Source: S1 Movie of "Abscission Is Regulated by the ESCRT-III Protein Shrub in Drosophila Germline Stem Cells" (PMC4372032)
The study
The authors examine abscission, the final cut separating sister cells, in the Drosophila female germline. A germline stem cell (GSC) divides to give a GSC and a daughter cystoblast (CB). The fusome, a germline organelle made of ER-derived vesicles, changes shape through the cell cycle and is used to stage GSC/CB pairs.

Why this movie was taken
It is one of the wild-type recordings used to time abscission. A dissected, living germarium, mounted in oil, is filmed by confocal microscopy. Germ cells express Par1-GFP (marks the fusome) and diffusible alpha-tubulin tagged with photoactivatable GFP, both driven by nos-GAL4 and both shown in green. The chosen pair has an exclamation-point-shaped fusome (G2 phase). Tubulin-PA-GFP was activated in the GSC cytoplasm with a brief 2-photon pulse between the first and second time points. Single panel, 10 frames; the caption gives "Time frame: 10 sec", probably the interval between frames. No clock or scale bar is visible.

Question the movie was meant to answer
After activation in the GSC, where is the tubulin fluorescence found over time, and do the GSC and CB share cytoplasm at this stage?

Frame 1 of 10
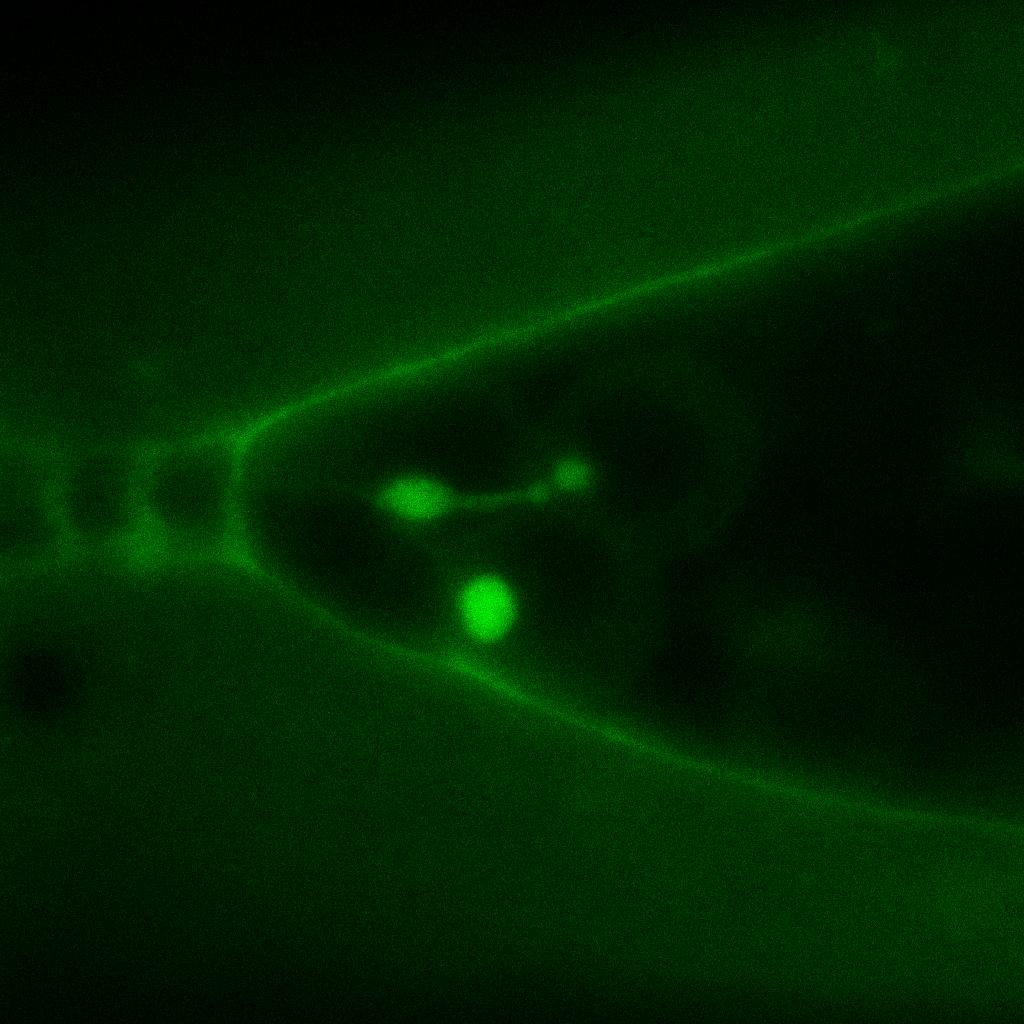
At the tip of the ovary's germarium, germline stem cells (GSCs) sit against a somatic niche of cap cells, just behind the stacked terminal filament cells visible here as a ladder. Each GSC divides to renew itself and make a cystoblast (CB) farther from the niche. In this lineage, cytokinesis is known to finish late: the sisters stay joined by a narrow bridge through which the fusome passes, until abscission cuts it in the following G2.

Here the pair is still joined by a fusome in the exclamation-point form. Par1-GFP marks a large anterior mass in the GSC, which tapers into a thin thread, swells slightly, then narrows before a small round piece, presumably in the CB. That narrowing probably lies near the bridge, where fusome material is being partitioned, but its shape cannot say whether cytoplasm still passes. The compact, brighter body nearby is probably the round fusome of another germ cell.

The cytoplasm around the fusome is nearly dark, as expected before tubulin-PA-GFP is activated. The coming pulse will light tubulin in the GSC alone: if the bridge is open, it should diffuse into the CB; if sealed, it should stay in the GSC. The faint somatic outlines are probably background, since nos-GAL4 drives expression in germ cells.

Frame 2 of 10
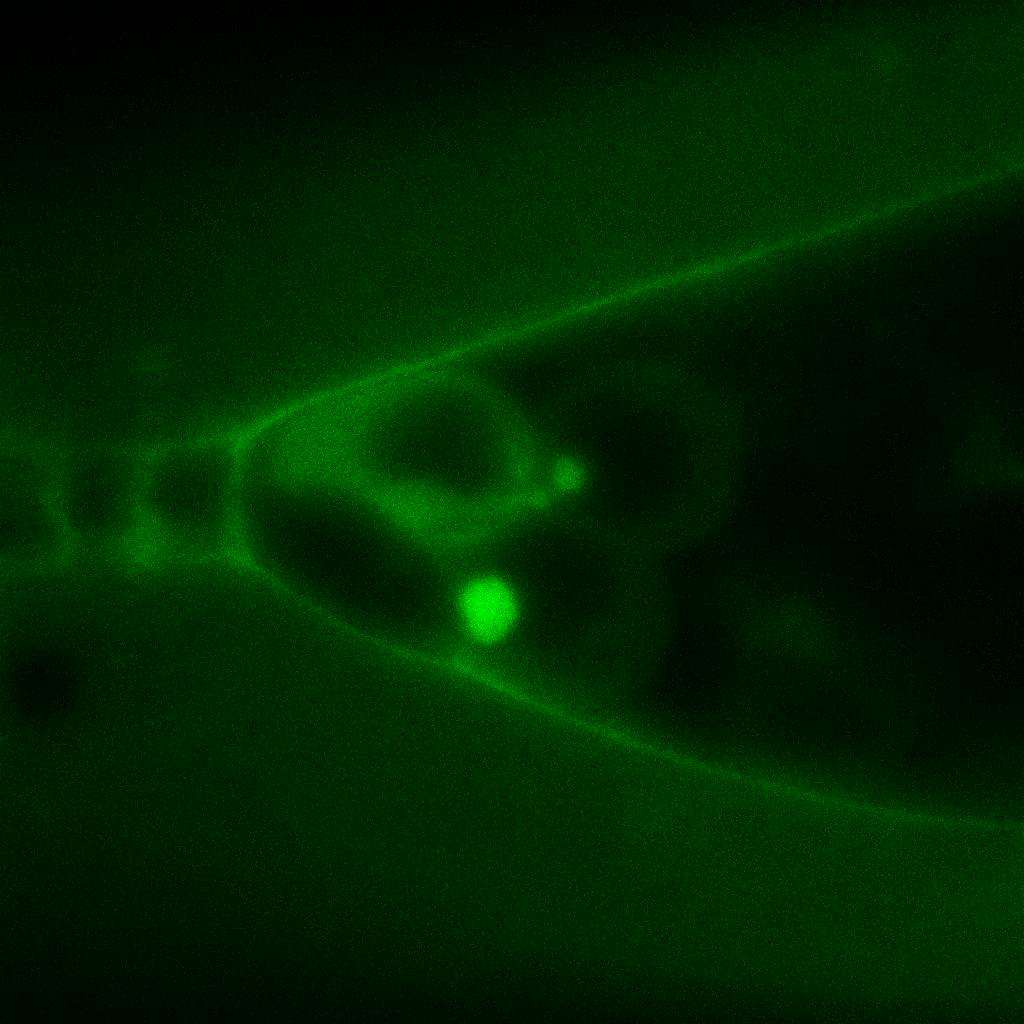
The GSC's cytoplasm now carries activated tubulin-PA-GFP, and its lit outline shows where this cell ends. Signal there has roughly doubled, from the niche side to the posterior edge. This fits rapid diffusion of mostly soluble dimers, and no distinct microtubules are resolved. The nucleus stays much darker than the cytoplasm, as expected if an intact envelope excludes tubulin in G2; its slight haze is probably light from cytoplasm above and below.

The CB's faint rim has brightened slightly, but so have the germ cell with the bright round fusome and the dark cell beside it, all by about a tenth of the GSC's gain. A step shared by cells with no bridge to this GSC is better explained by blurred light from the lit cell, or slight stray activation, than by transfer. It is too early to tell a sealed bridge from slow passage through a narrow one. The lit cytoplasm tapers along the fusome thread to its small swelling, while the round piece lies just beyond, which supports placing the bridge near that narrowing and the round piece in the CB.

The GSC's large Par1-GFP mass has lost most of its contrast with the cytoplasm. The pulse probably bleached it rather than dismantled it, since the thread and its swelling remain in place.

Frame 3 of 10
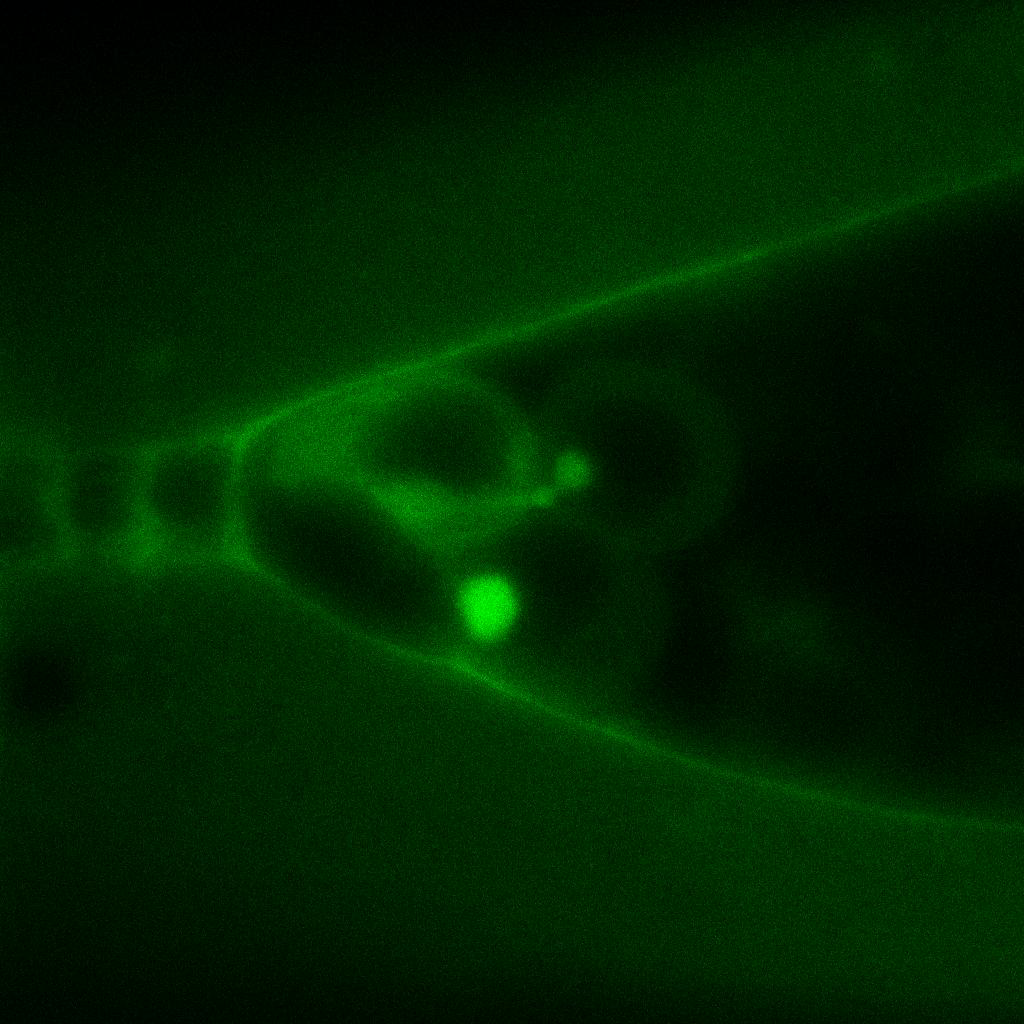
The CB's perinuclear cytoplasm is marginally brighter around its dark nucleus, while the GSC's cytoplasm has dimmed very slightly. A first trickle of activated tubulin through an open bridge would look like this, but the germ cell with the bright round fusome has also risen by a little less. The CB's lead over it is too small to count as transfer, and a slight shrinkage of the CB's outline points to a focus shift that could alter its rim. The bridge is therefore only possibly open, and bleaching alone could explain the GSC's dimming.

Most activated tubulin remains in the GSC. If the bridge is open, exchange is slow compared with the rapid spread inside the GSC, as expected for a narrow channel partly filled by fusome.

The GSC's large Par1-GFP mass has regained some contrast with the surrounding cytoplasm. Unbleached Par1-GFP probably exchanges onto the fusome from the rest of the cell, though a focus shift could contribute. The thread, swelling and round piece keep their arrangement, with no sign of fusome remodelling at this timescale.

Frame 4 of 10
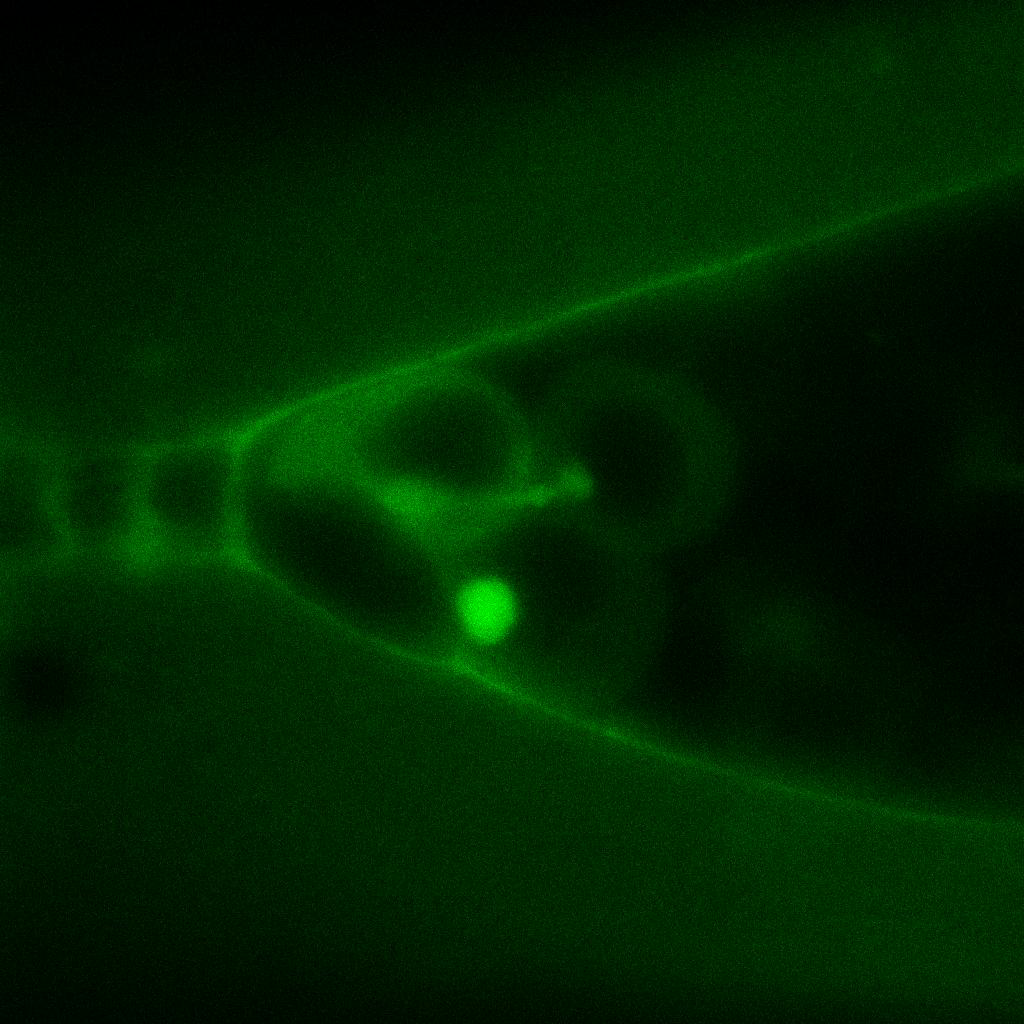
The CB's cytoplasm has brightened distinctly, making a clear ring around a nucleus that stays dark. The step is about a tenth of what the GSC gained at the pulse, and the germ cell beside the bright round fusome barely changes. Activated tubulin is therefore probably passing from the GSC through an open bridge, so the two cells probably still share cytoplasm in this G2 stage. The ring has brightened on the CB's far side too, as expected if tubulin mixes quickly once inside and the bridge is the slow step. The GSC still holds most of the signal. The neighbour's steadiness argues against leakage or a general rise in background.

The CB's fusome piece looks dimmer and less round, and the narrowing between it and the thread is less distinct. A small tilt or focus shift is more likely than remodelling over one interval, and it could also add a little to the CB's apparent gain. The fusome's continuity therefore does not itself prove that cytoplasm passes. The GSC's Par1-GFP mass has again gained contrast, which continues its partial recovery after the pulse.

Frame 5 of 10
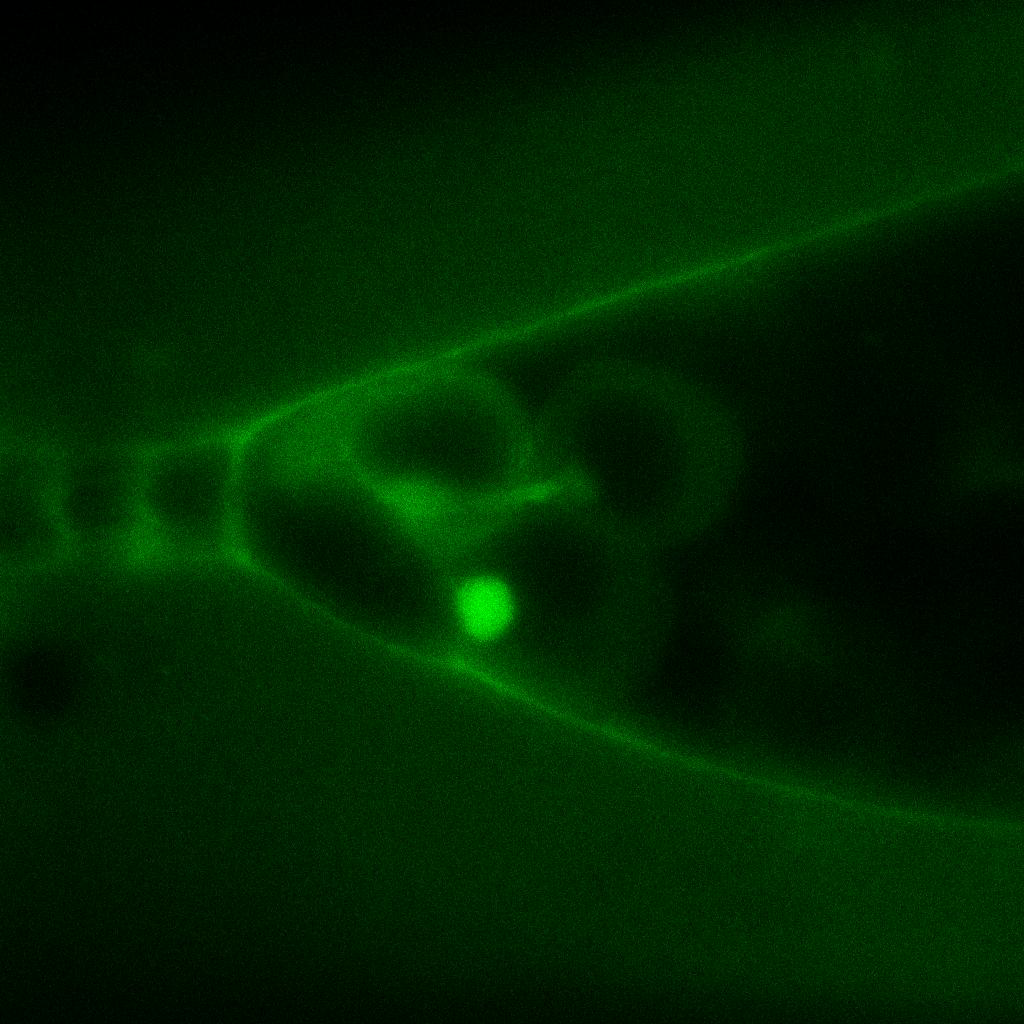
The CB keeps its share of tubulin and may have gained slightly more, while the GSC's cytoplasm looks a little dimmer, so the difference between the sisters is narrowing slowly. The CB's ring is at least as clear as before, including on the side facing the GSC, and its nucleus stays dark. Repeated imaging should bleach both cells, so a CB that holds its signal while the GSC loses some is better explained by continued supply through an open bridge than by bleaching alone. The step is small, and the GSC remains clearly brighter, consistent with the bridge limiting exchange. The germ cell with the bright round fusome is still fainter than the CB.

The CB's fusome piece has faded into a diffuse patch, while the adjoining swelling looks like a smooth bar. Continued drift out of focus probably explains this better than fusome disassembly or abscission, and it still leaves some uncertainty about the CB's small gain.

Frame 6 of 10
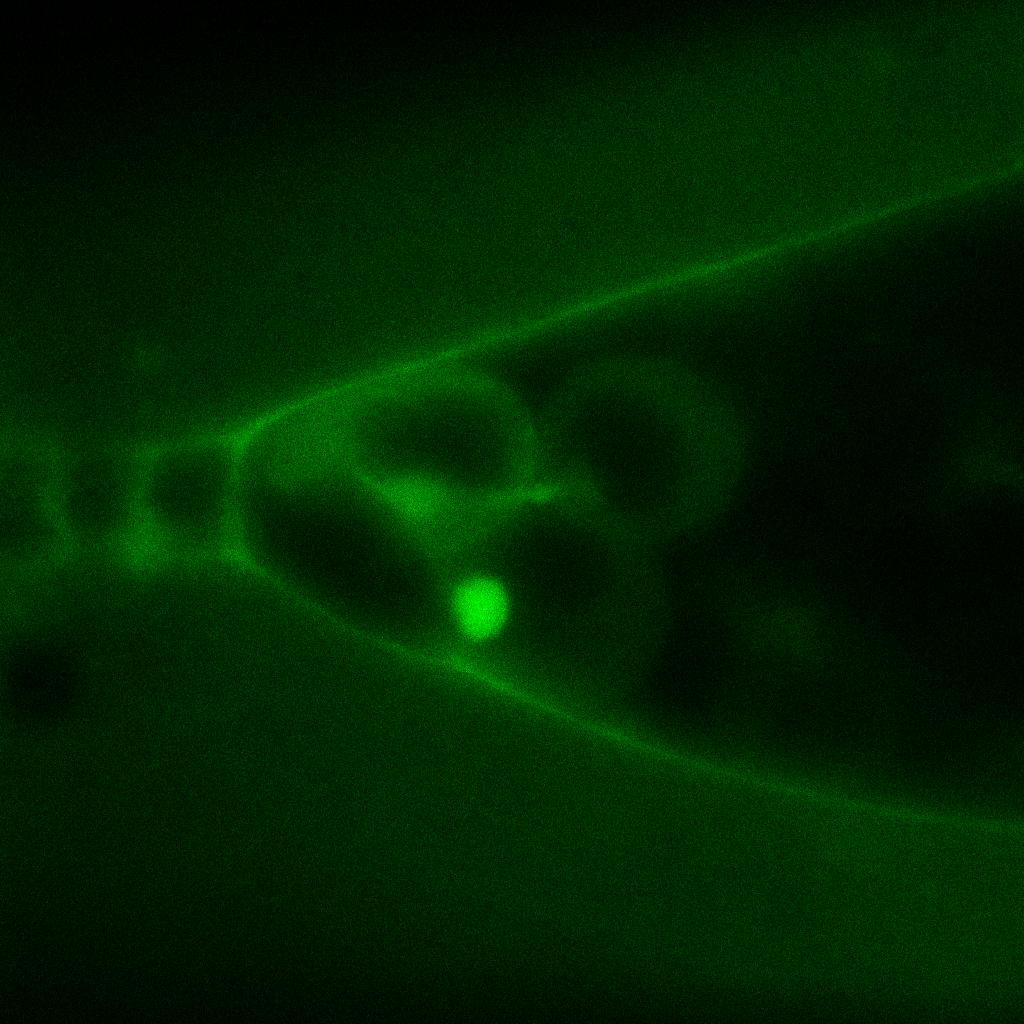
The CB gains more activated tubulin, its ring brightening on the far side and toward the GSC, while the GSC's cytoplasm dims again and remains clearly brighter. The germ cell with the bright round fusome does not change. Loss in one sister and gain in the other is what flow down the difference through an open bridge predicts; bleaching could dim the GSC but could not brighten the CB. A bridge that had already closed would leave the CB flat or fading, so the two cells probably still share cytoplasm at this point. The gain is smaller than the CB's largest step. That step may have been inflated by focus, or the flow may be slowing, and some GSC tubulin may be held in microtubules and unable to diffuse, though none are resolved.

The fusome thread again ends in a compact swelling, while the CB's patch has faded further. The swelling's return after looking like a smooth bar favours shifting focus over remodelling, and the lost patch is not evidence of abscission.

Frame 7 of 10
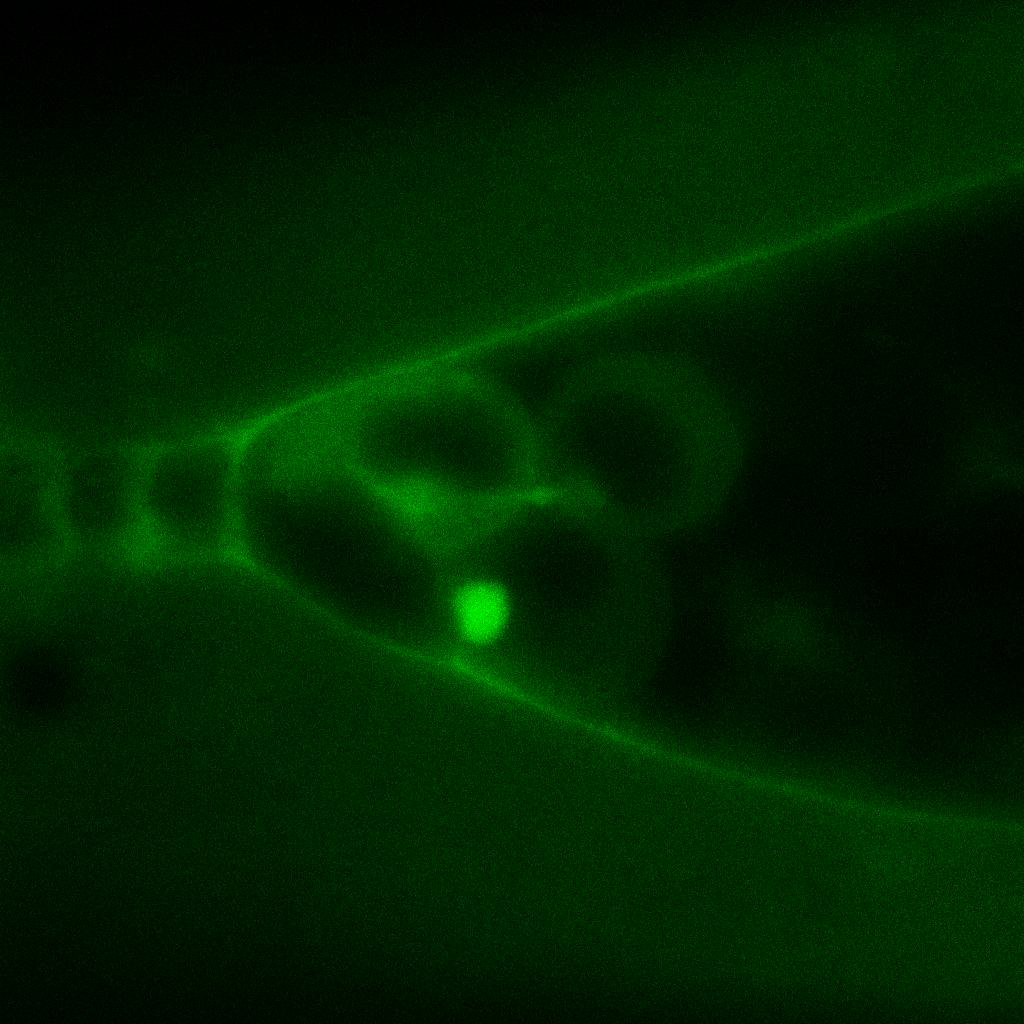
The CB gains a little more activated tubulin, its ring standing out more clearly against the nucleus, while the GSC is about as bright as before or marginally dimmer. The germ cell with the bright round fusome is almost unchanged, so the CB's gain is probably still supply through the bridge. The step is smaller than the last, as it would be if inflow were slowing, though focus could hide or add a change of this size.

The swelling on the fusome thread now leads into a broader, diffuse wedge in the CB, beside its nucleus. This wedge is probably blurred Par1-GFP from the CB's fusome piece, perhaps with tubulin-filled cytoplasm around the bridge's mouth; with both markers in one channel, they cannot be separated. The fusome shows no break, and the sisters remain unequal.

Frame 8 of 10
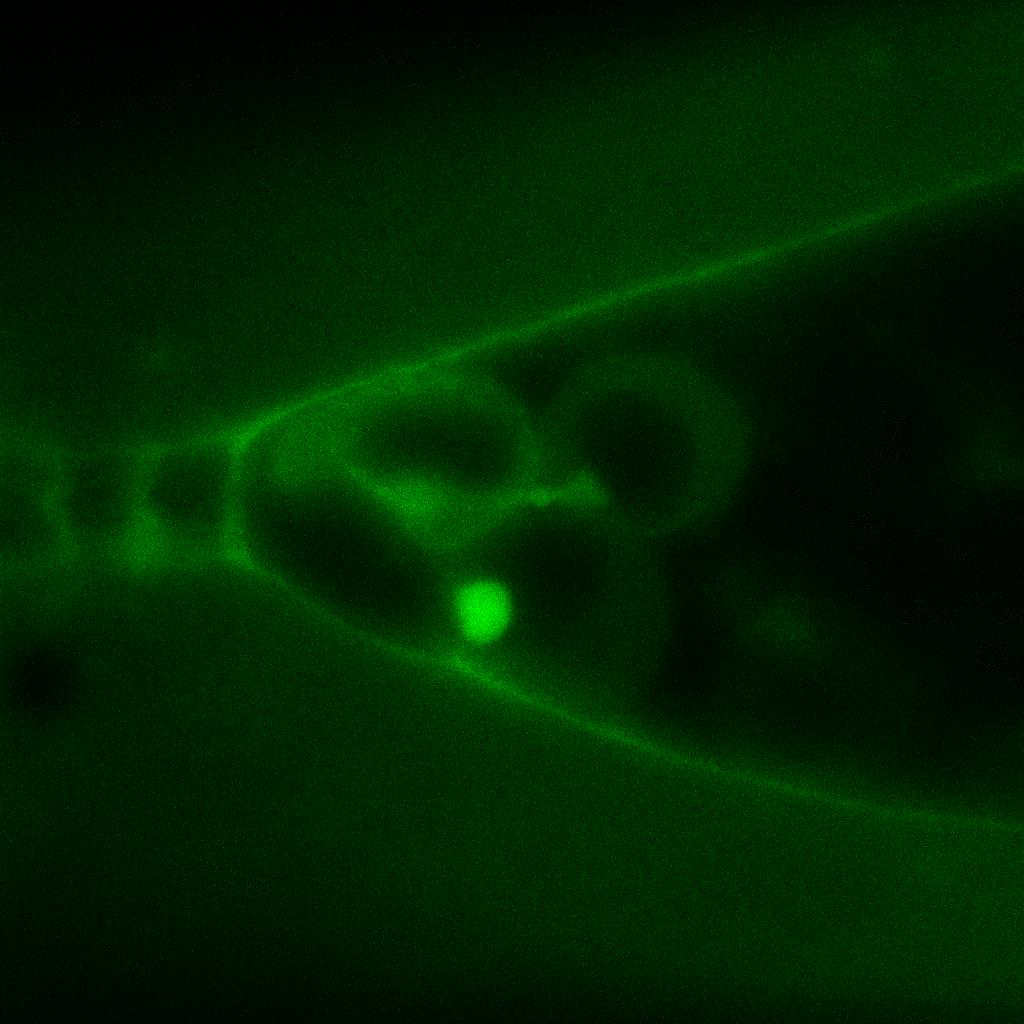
The CB's rise has levelled off: its ring is about as bright as before all the way round a dark nucleus, while the GSC, still much brighter, has dimmed at most marginally. The germ cell with the bright round fusome stays fainter than the CB and does not change. Tubulin should keep flowing down the remaining difference if the bridge is fully open, so the levelling suggests that inflow has become small enough to be offset by bleaching, that much of the GSC's tubulin is not free to diffuse, or that the bridge has become less permeable. One interval cannot separate these, and the slight widening of the CB's outline means focus could mask a small gain.

The CB's fusome piece has come back into view as a sharper wedge that flares from the swelling toward the CB nucleus. Its return supports loss of focus as the cause of the earlier fading, rather than disassembly or abscission. Its sharp edge makes Par1-GFP on fusome a better explanation for the wedge than tubulin pooled at the bridge's mouth. The fusome looks continuous between the sisters, but that alone does not show that cytoplasm passes.

